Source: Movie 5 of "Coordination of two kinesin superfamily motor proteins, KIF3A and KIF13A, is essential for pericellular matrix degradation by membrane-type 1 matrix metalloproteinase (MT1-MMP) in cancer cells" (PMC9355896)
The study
The authors ask which kinesins, motor proteins that carry cargo along microtubules, transport vesicles containing MT1-MMP, a membrane-bound protease that degrades extracellular matrix, in the invasive human fibrosarcoma line HT1080. They use siRNA knockdown, matrix degradation and invasion assays, and live imaging of tagged proteins.

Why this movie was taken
It is part of the live imaging of individual tagged kinesins together with MT1-MMP. Cells were transfected with MT1-RFP (red, tagged MT1-MMP) and KIF3A-GFP (green, tagged kinesin KIF3A); overlap of the two appears yellow to orange. No siRNA is described for this movie. Cells sit on a gelatin-coated glass bottom at 37°C. Single merged two-colour confocal panel, images taken every 3 s. No clock or scale bar is visible in the frames supplied.

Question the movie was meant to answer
Where are the MT1-RFP and KIF3A-GFP signals in the cell, do they overlap, and how, if at all, do they move over time?

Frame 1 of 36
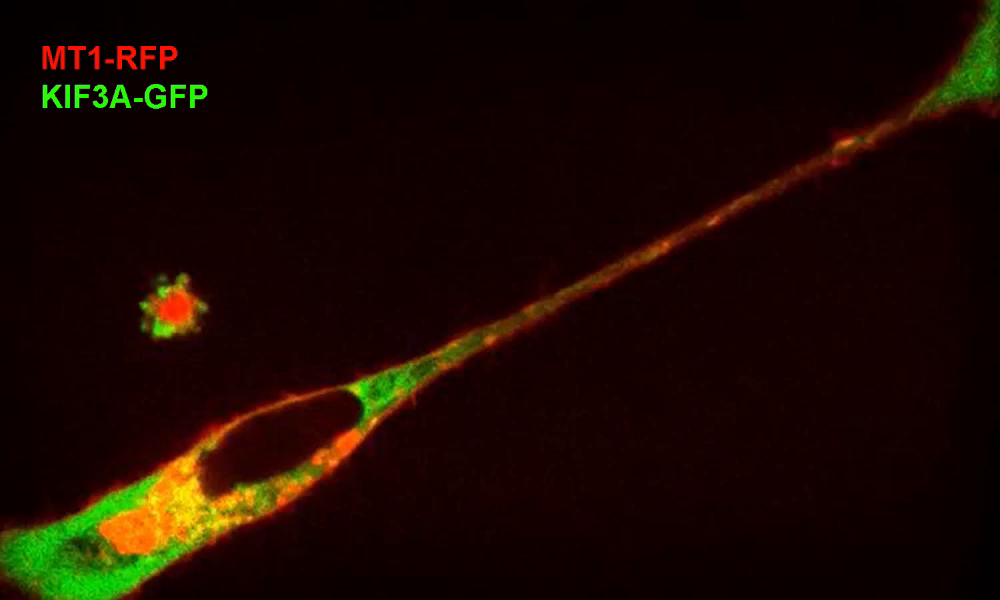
HT1080 fibrosarcoma cells invade by delivering MT1-MMP, a membrane-anchored protease, to the surface, where it cuts matrix. The protease travels through the secretory pathway and is also endocytosed and recycled in vesicles. KIF3A, known from other work as a motor subunit of heterotrimeric kinesin-2, walks toward microtubule plus ends, usually outward from the cell centre. In macrophages, kinesin-1 and kinesin-2 move MT1-MMP vesicles outward and dynein moves them inward (PMC10494930). The movie asks whether the tagged motor and protease share carriers, and whether those carriers move over about 96 s.

The cell is strongly elongated. Its dark oval, lacking both proteins, is probably the nucleus, although no DNA marker confirms this. MT1-RFP is concentrated in a large mass and smaller bodies beside it, probably Golgi, endosomes or lysosomes, and it also outlines the plasma membrane, so some protease appears to have reached the surface. KIF3A-GFP fills the broad cytoplasm diffusely, as expected if much of the overexpressed motor is soluble. The signals overlap most beside the oval, but in such crowded cytoplasm this does not prove a shared vesicle.

A long, thin process carries both signals, with a few mixed spots, to another KIF3A-rich region, either this cell's far end or a neighbour. The process is the best place to watch for transport. The separate blebbed body is probably a dying cell or fragment. One frame cannot show movement.

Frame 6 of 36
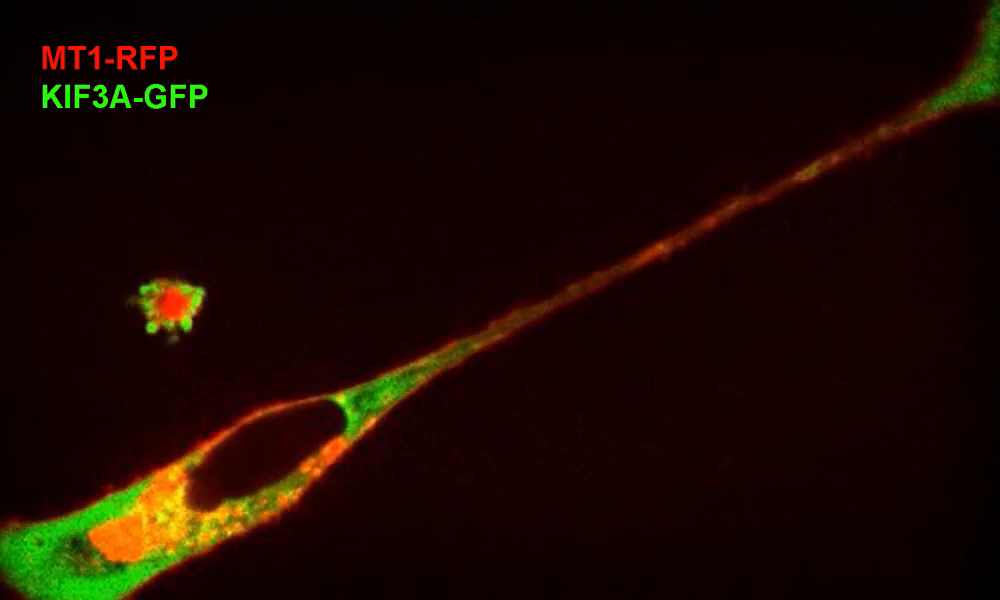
The cell is pulling its body away from the long process. The oval and the MT1-RFP mass beside it shift together, steadily, by about a tenth of the oval's length, while the separate blebbed body barely moves. This argues against simple stage drift. Actomyosin contraction, or release of tension in a stretched process, probably drives it. Because the organelles ride along, their displacement is not evidence of kinesin transport.

Protein distribution is otherwise stable: KIF3A-GFP stays diffuse, and overlap remains strongest beside the oval. Near the far end of the process, the brightest mixed patch shifts outward by about a fifth of the oval's length by frame 4, then loses its outline. A second mixed patch, nearer the oval and faint from the start, brightens almost in place by frame 6. The first shift could be an outward carrier, but most of it falls in a single 3 s gap and the patch is edged by ruffling membrane, so its identity is uncertain. Brief MT1-RFP-lined spikes and ruffles come and go along the process, consistent with protease on a restless plasma membrane.

The blebbed body remodels its KIF3A-rich blebs within seconds around a steady MT1-RFP core. It is therefore mechanically active rather than inert debris, though it may still be dying.

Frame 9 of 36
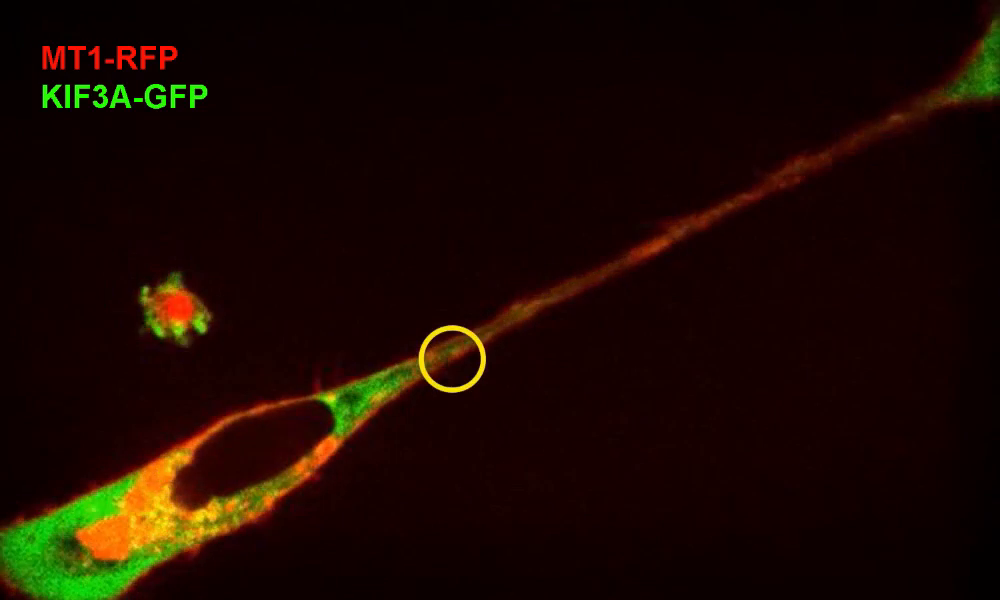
The cell keeps stretching its process. The oval and the MT1-RFP mass move together by a further small step away from it, while an MT1-RFP-rich stretch midway along stays almost in place. The KIF3A-rich region at the far end draws the opposite way by about an eighth of the oval's length. The two ends are therefore separating, which fits traction at both ends better than the release of stored tension I suggested earlier. Two cells pulling apart remains possible.

A compact spot carrying both MT1-RFP and KIF3A-GFP lies just short of that far region and moves outward by about a tenth of the oval's length over frames 6–9. The far region withdraws at least as far, so the spot may simply be carried along. The mixed patch nearer the oval dims and does not follow it.

The authors' circle, present from frame 8, marks where the cell body narrows into the process, a bottleneck that outbound carriers would have to pass. Inside it, both proteins give a faint, mottled signal, with a slightly clearer mixed speck in frame 9. This could be a carrier bearing motor and protease, but it is too faint here to give a direction.

The blebbed body extends KIF3A-rich blebs, then largely withdraws them within about 3 s.

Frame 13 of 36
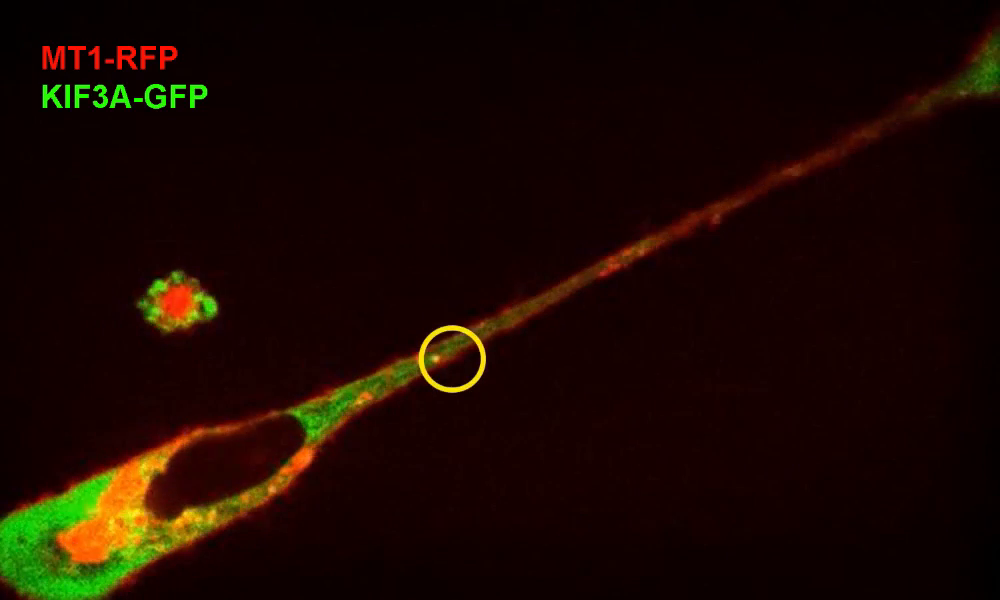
A small carrier bearing both MT1-RFP and KIF3A-GFP is probably now present at the bottleneck. Faint specks carrying both signals step toward the body through frames 9–12, and one is sharp by frame 13, on the body side of the circled region, with its two signals coinciding. It is probably one spot coming into focus, displaced inward by about an eighth of the oval's length.

The cell pulls its body away from the process faster than that, carrying the oval and MT1-RFP mass back by roughly a sixth of the oval's length. The KIF3A-rich cytoplasm ahead of the oval is drawn out into a longer taper. The midway MT1-RFP stretch, nearly fixed earlier, now slides toward the body too, so the process itself is being drawn along. The spot's inward motion therefore needs no motor: the retreating cytoplasm could carry it.

Near the far end, the other mixed spot goes on outward through frame 11, by a further tenth of the oval's length, while the edge of the KIF3A-rich region ahead of it holds still. It then merges with that region. This short outward movement of both proteins fits kinesin-2 cargo better than passive pulling does, although local membrane flow, or a neighbour's dynein if that region is another cell, could also explain it.

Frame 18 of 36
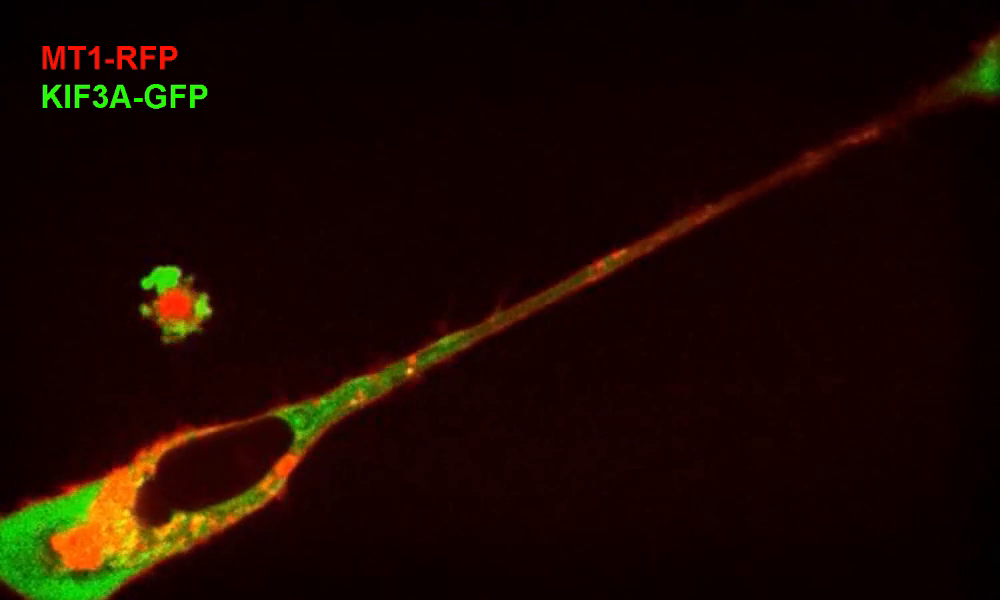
The spot carrying both MT1-RFP and KIF3A-GFP at the bottleneck persists across this interval, which supports a real carrier, but it travels toward the cell body by about a sixth of the oval's length. The oval moves the same way by less than half that and the midway MT1-RFP stretch by about two thirds, so cell retraction explains much of the shift, leaving only a small inward motion of its own. That is not the outward run expected of kinesin-2 if microtubule plus ends point away from the body. Dynein, a passive motor riding along, or local membrane drag could each explain it.

From frame 15 an MT1-RFP-rich spot lies across the narrow process from the first, and the pair then move inward together. The newcomer has no matching KIF3A-GFP peak, so the motor appears genuinely enriched on the first spot and is not just present wherever MT1-RFP is bright. They could be neighbouring endosomes or one elongated carrier, and a membrane fold remains possible since a short spike lies beside them. The pair's apparent pause in frames 16–17 is a repeated image.

Toward the far end, an elongated MT1-RFP patch with weaker KIF3A-GFP shifts outward by about a quarter of the oval's length over frames 14–18, and the process just behind it shifts half as far. It could be membrane sliding outward, with or without cargo.

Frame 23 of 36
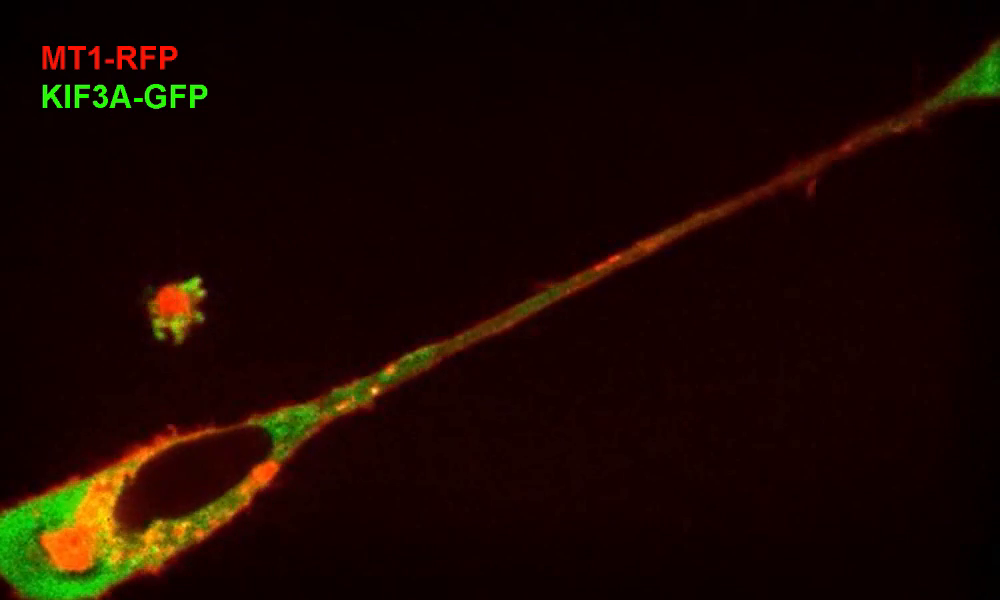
Two neighbouring MT1-RFP-rich spots at the bottleneck now separate along the process, which makes a single rigid carrier or membrane fold less likely. The first, clearly mixed with KIF3A-GFP, moves toward the body by nearly a quarter of the oval's length. Its partner moves only about a seventh, close to the oval's own shift, and shows some KIF3A-GFP by frame 22. The midway MT1-RFP stretch has almost stopped sliding inward, so the process is lengthening between it and the retreating body.

Retraction alone therefore explains the partner's motion but not all of the first spot's. That extra inward movement is small and stepwise over about 15 s, without a long run. Dynein could be pulling a carrier that also bears KIF3A, since dynein and kinesin-2 both move MT1-MMP vesicles in macrophages (PMC10494930), but uneven cytoplasmic flow remains possible. Colocalisation persists here; this pair shows no outward transport.

The blebbed body's largest KIF3A-rich bulge gives way to others around its edge, then disappears by frame 22, leaving smaller blebs around the MT1-RFP core, consistent with continuing cortical contraction.

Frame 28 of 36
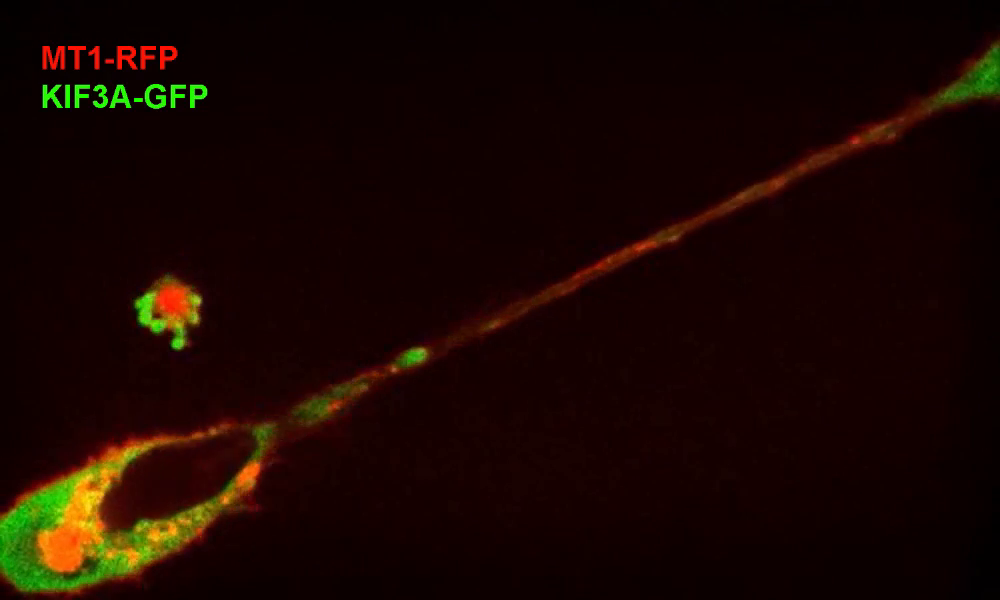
The spot carrying both MT1-RFP and KIF3A-GFP near the bottleneck probably reverses. It is nearest the oval in frame 24, then steps outward by about a sixth of the oval's length by frame 28. Meanwhile the oval retreats by roughly a tenth and the midway MT1-RFP stretch slides slightly inward, so retraction opposes this movement and cannot explain it. The two signals coincide at every step, as expected of a shared carrier that kinesin-2 could be moving outward. The link is not secure: the pair of spots first draw level across the process, both dim from frame 26, and the process could have twisted as it changed shape.

The process also thins at its base and breaks into beads. Through frame 25, KIF3A-rich cytoplasm runs continuously from the oval into the process. By frame 26 it narrows beside the oval, and a compact KIF3A-rich bead with little MT1-RFP inside appears farther out, growing rounder and brighter by frame 28. Stretching may raise membrane tension and squeeze cytosol into pockets, as in the pearling of tethers in other cells. MT1-RFP remains faintly visible along the dark neck, so the base may be intact and partly out of focus.

The bead moves toward the body by about a tenth of the oval's length over frames 26–28, opposite to the mixed spot, so it is better explained as displaced cytosol than as outward cargo.

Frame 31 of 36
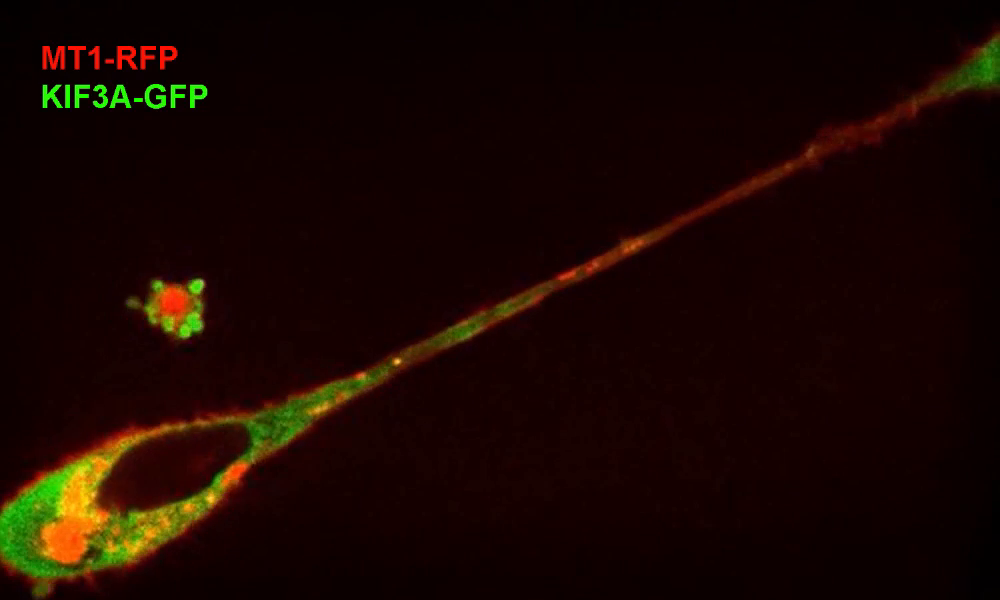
The cell has not severed its process: KIF3A-rich cytoplasm again runs continuously from beside the oval into it. The gap largely fills by frame 29 and becomes a smooth taper by frame 31. The base may simply have dipped out of the confocal plane, although cytosol flowing back as tension eased could also refill it.

The MT1-RFP mass has stopped retreating and even shifts slightly toward the process, consistent with a pause in retraction. The KIF3A-rich bead moves inward by frame 29, then blends into the refilled cytoplasm. The spot carrying both proteins takes one more small step outward by frame 29, past the inward-moving bead, and regains its brightness in both signals. From its turning point in frame 24 it has advanced about a fifth of the oval's length in 15 s against a retreating body. If it is one spot throughout, this is the best candidate near the body for outward transport of a shared carrier. It then stays almost still through frame 31, so any run is short and ends as the body stops retreating.

Toward the far end, MT1-RFP-lined membrane becomes ruffled and spiky, probably through actin-driven protrusion or slack membrane. The blebbed body keeps rearranging its KIF3A-rich blebs.

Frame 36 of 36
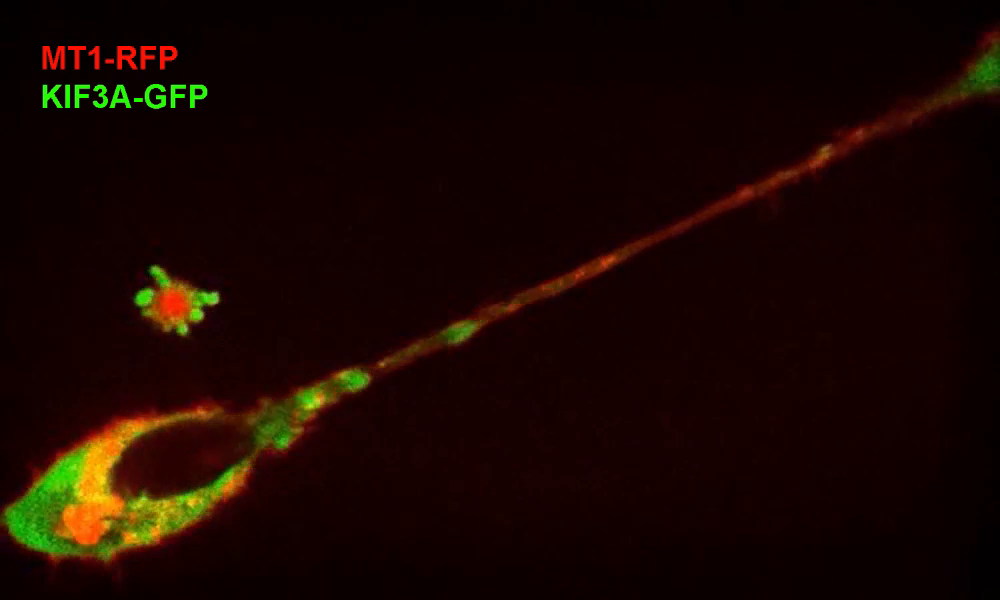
The cell has switched from lengthening its process to shortening the inner half. The MT1-RFP mass advances toward the process by about a sixth of the oval's length, while the midway MT1-RFP stretch slides back toward the body by about as much. The outer half lengthens, and the ruffles near the far end flatten, as if slack there is being taken up.

KIF3A-rich cytoplasm at the base turns lumpy in frame 34, smooths in frame 35, then gathers into separate beads by frame 36. Because this beading accompanies shortening, stretch alone, my earlier explanation, looks inadequate; local cortical contraction squeezing cytosol is plausible, though focus may contribute.

The tiny mixed spot travels inward together with the midway stretch through frame 35, by the same distance, so it was probably carried passively; in frame 36 it is much dimmer and slightly farther out. Over the whole movie, MT1-RFP and KIF3A-GFP overlap mainly beside the oval and in a few spots. Most spot movement is inward with the retracting cell, but one mixed spot near the far end and, probably, the one near the body make short outward movements that retraction does not explain. Shared carriers are well supported; that kinesin-2 drives the outward steps is possible but not demonstrated.

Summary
HT1080 cells expose MT1-MMP at their surface to cut matrix, and kinesins are candidate motors for bringing it there. Here MT1-RFP stays concentrated in a mass beside the dark oval, probably the nucleus, and lines the plasma membrane, while KIF3A-GFP is mostly diffuse in the cytoplasm. Three images are repeated, so the movie spans about 96 s. From 0 to about 75 s the cell body draws away from its long process by over half the oval's length, carrying its organelles along and thinning the taper. A mixed spot near the far end moves outward from about 15 to 27 s. Another, at the bottleneck, is sharp by about 33 s and moves toward the body until about 63 s, partly with the retracting cytoplasm. It then probably turns and moves outward until about 78 s, while the body still retreats. KIF3A-rich cytosol gathers into a bead at 69–75 s, then appears continuous again by 84 s. By 96 s the body has advanced back toward the process, its opposite end is rounded, and beads have formed at the base. Contractility probably drives these shape changes, although loss of adhesion or focus drift could contribute.

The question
The movie answers this in large part. Location is clear: MT1-RFP marks perinuclear compartments and membrane, while KIF3A-GFP is largely cytoplasmic (frames 1, 9, 18, 28 and 36). Overlap is strongest beside the oval throughout, where crowding prevents proof. In the process, a compact spot carries coincident peaks of both proteins (frames 12–36), while a neighbour just as rich in MT1-RFP at first lacks a KIF3A-GFP peak (frames 15–18), so a shared carrier is likely within the limits of resolution. Movement goes both ways. Inward movement dominates and mostly follows retraction, though the spot outpaces the oval (frames 13–23). Outward movement is brief: about a fifth of the oval's length for the spot near the far end (frames 6–11), and about the same for the bottleneck spot (frames 24–29), against retraction. The first is partly shared with the withdrawing far region; the second depends on linking a spot that dims in frames 26–28. At 3 s intervals fast carriers could be missed. KIF3A's role in moving MT1-MMP is not tested here.

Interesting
1. The process base beads, recovers and beads again (frames 26–36), the last time while the inner process shortens. Local cortical contraction may squeeze cytosol into pockets. Confidence is moderate that the beads are real, low on cause. Fast z-stacks with actin and myosin markers, plus blebbistatin, would test this.

2. A mixed spot outpaces the retracting oval inward (frames 13–23), then apparently reverses and moves outward against retraction (frames 24–29). A carrier bearing both dynein and kinesin-2 could do this; in macrophages dynein moves MT1-MMP vesicles inward and kinesin-2 outward (PMC10494930). Confidence is high in the inward path, moderate in the reversal, low on the motors, because twisting or uneven flow could contribute. Faster z-stacks with a cytoplasmic flow marker and EB3 to show microtubule polarity, then separate inhibition of dynein and loss of KIF3A, would separate these.

3. The separate body extends and withdraws KIF3A-rich blebs around a steady MT1-RFP core, suggesting that soluble cytosol enters blebs while MT1-MMP compartments stay behind. Confidence is high in the blebbing, moderate in this explanation. Soluble GFP would test whether KIF3A is specifically enriched, and annexin V with a viability dye would show whether the body is dying.

